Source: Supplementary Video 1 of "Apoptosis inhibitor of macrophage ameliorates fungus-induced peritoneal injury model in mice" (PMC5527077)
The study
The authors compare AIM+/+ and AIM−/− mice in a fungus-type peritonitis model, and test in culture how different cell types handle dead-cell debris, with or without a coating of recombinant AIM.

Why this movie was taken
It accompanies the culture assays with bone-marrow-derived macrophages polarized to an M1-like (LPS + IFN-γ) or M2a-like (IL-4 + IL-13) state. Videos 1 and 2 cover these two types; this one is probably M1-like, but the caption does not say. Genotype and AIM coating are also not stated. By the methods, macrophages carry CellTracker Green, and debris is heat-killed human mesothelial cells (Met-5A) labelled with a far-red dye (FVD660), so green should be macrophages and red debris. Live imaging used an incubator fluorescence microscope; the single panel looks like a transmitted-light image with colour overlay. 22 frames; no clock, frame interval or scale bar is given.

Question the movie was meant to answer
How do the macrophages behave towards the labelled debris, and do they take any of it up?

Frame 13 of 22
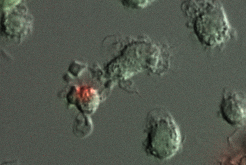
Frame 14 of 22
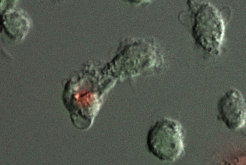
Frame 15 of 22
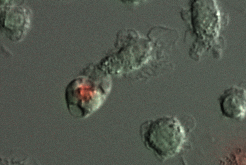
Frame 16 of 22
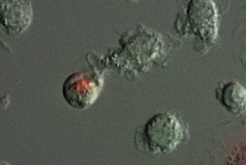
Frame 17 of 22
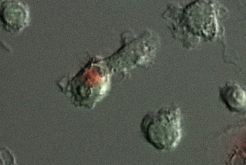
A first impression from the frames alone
The smooth sphere may be a dying cell already inside a thin membrane sleeve from the central macrophage, engulfed at a distance and then reeled in. The notes read frames 14–16 mainly as the neighbour taking back its own blebs. The frames allow another reading. At frame 13 folded membrane bridges to the neighbour's flank. At frame 14 a taut strand runs from the central cell along the neighbour's side toward the lower bleb. At frame 15 one smooth outer contour surrounds the granular FVD660-bearing body, a clear compartment at the far end and a pale one near the neck, and inner edges are visible inside that contour. At frame 16 the sphere hangs on a narrow tether, and by frame 18 it has been brought to the central cell's position. A thin phagocytic veil sweeping body and blebs into one sac would explain the smooth outline, the inner edges, the tether and the later pull together. Phagocytosis at the end of a process is known in other phagocytes such as microglia. Its use here is inference, because no sealed cup is resolved. It would move the likely uptake step to frames 13–15, earlier than the final merger.

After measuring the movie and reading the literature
Macrophage may bag a dying cell before retrieval
In one filmed event, a dying cell loaded with labelled debris and its blebs come together under one smooth outline tethered to a neighbouring macrophage, which then flows over it and ends with it; whose membrane makes the smooth outline was not tested and cannot be told from this film.

The test that would decide this finding cannot be run: both cells carry the same green dye, so no signal marks the eater's membrane alone. A second test, run late, came out against a key argument. Double edges are not special to frames 14-16: about 11-17 of 32 rays score there, but 12-15 score at frame 5 and 11-13 at frame 7, when the cell only ruffles, and 7-9 in an untouched cell at frame 15.

What is seen, in one event, is still striking. A debris-bearing cell sheds pale blebs on several sides at frames 10-12. At frame 13 thin sheets link it to the macrophage. At frame 14 a bright strand leaves the macrophage, runs down the cell's flank and rounds a lower clear compartment. By frame 15 one smooth outline holds body and compartments, and its area shrinks from 2641 to 1504 px between frames 12 and 16. The sphere then hangs on a neck. From frame 16 to 18 the red cargo moves some 50 px to the macrophage's position, with at most 3 px of stage shift.

The firmest step is between frames 16 and 17. Green on the prey side rises by about 45-50% and falls by about 45% on the macrophage side, with the same sign in 5 of 5 cut positions, while three untouched cells change by -7 to +20%. From frame 18 there is one macrophage-sized body with red conserved, although its green later falls below the earlier sum. So engulfment by frame 18 is likely (about 0.85). An earlier macrophage sleeve is an even bet (0.5): strand, gathering and shrinkage favour it; the undistinguished rim, lack of earlier macrophage dye loss and unspecific double edge do not. Closure and pulling force are inferred. 'At a distance' is too strong, since the outlines touch from frame 1.

The bag is repeated in 0 of 2 other movies. Video 2 shows a looser relative, a strand beside a rounded dye-bearing cell and later drawing-in of red bodies; Video 3 shows none clear.

The paper cites the video only as phagocytosis; Figs 6, 7 and S6 give percentages and static images. The nearest known result is the hauling of tip phagosomes by microglia, with whole-corpse envelopment in fly macrophages and consumption of dead bead-laden macrophages. This is at most a new case of a known kind. A membrane reporter in the eater alone would settle it.

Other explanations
(a) The neighbour's own membrane: blebs reabsorbed, or membrane lifting off a shrunken core, with the macrophage attached at the neck; real engulfment at 16-17. For: it was blebbing; compartments lie where blebs were; rim green and macrophage dye give no sign of a sleeve; double edges occur on this cell before blebbing. Against: the strand along the flank; the outline shrinks rather than swells. About 0.38.
(b) The neighbour recovers and crawls under or over the macrophage, or the two fuse. For: ruffles at 17; 2-D view only; macrophage-like green. Against: earlier vesicle shedding; one macrophage-sized body at the end; compact red kept. About 0.1.
(c) Focus, drift or splice artefact. Against: even frame differences 8.3-10.6; small stage shift at 16-18; red conserved. About 0.02.

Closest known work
Nearest: PMC9674339 (opened): zebrafish microglia form phagosomes at the tip of long extensions and haul them to the cell body. Same order; differs in cell type and in having labelled eater membrane.
PMC7262594 (opened): fly macrophages envelop whole corpses in cups nearly as large as themselves, or draw pieces along filopods.
PMC6571464 (opened): time-lapse of a macrophage consuming a dead bead-laden macrophage with its cargo.
PMC11524473 (opened): microglia cannibalise dead phagocytic microglia.
PMC5319838 (opened): macrophages take up dead Mtb-laden macrophages.
Left as new, if the veil is real: gathering scattered blebs and body into one bag before cytoplasmic flow, in one cultured mouse macrophage. Search only, not opened: PMC7612538, PMC10952863.

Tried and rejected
Double edge as proof of a second membrane: not specific (frame-5 and frame-7 prey and the frame-15 reference also score). Green rim as eater membrane: 8-9 counts beyond the edge at 14-16 against 6-7 at 11-12, but 7-8 in the reference cell and 8 in blurred earlier frames. Green in the clear compartments (4.6, 6.4, 10.0 at frames 13-15) is confounded by the core, whose own green reads 8.0 > 12.9 from frame 11 to 16. Solidity alone: the cell was already 0.95 at frame 1. Automatic segmentation could not split the touching cells; hand-placed cuts shifted by +/-6 px were used. 'At a distance' is overstated: the outlines already touch at frame 1. Searches found no bleb-enclosing bag.

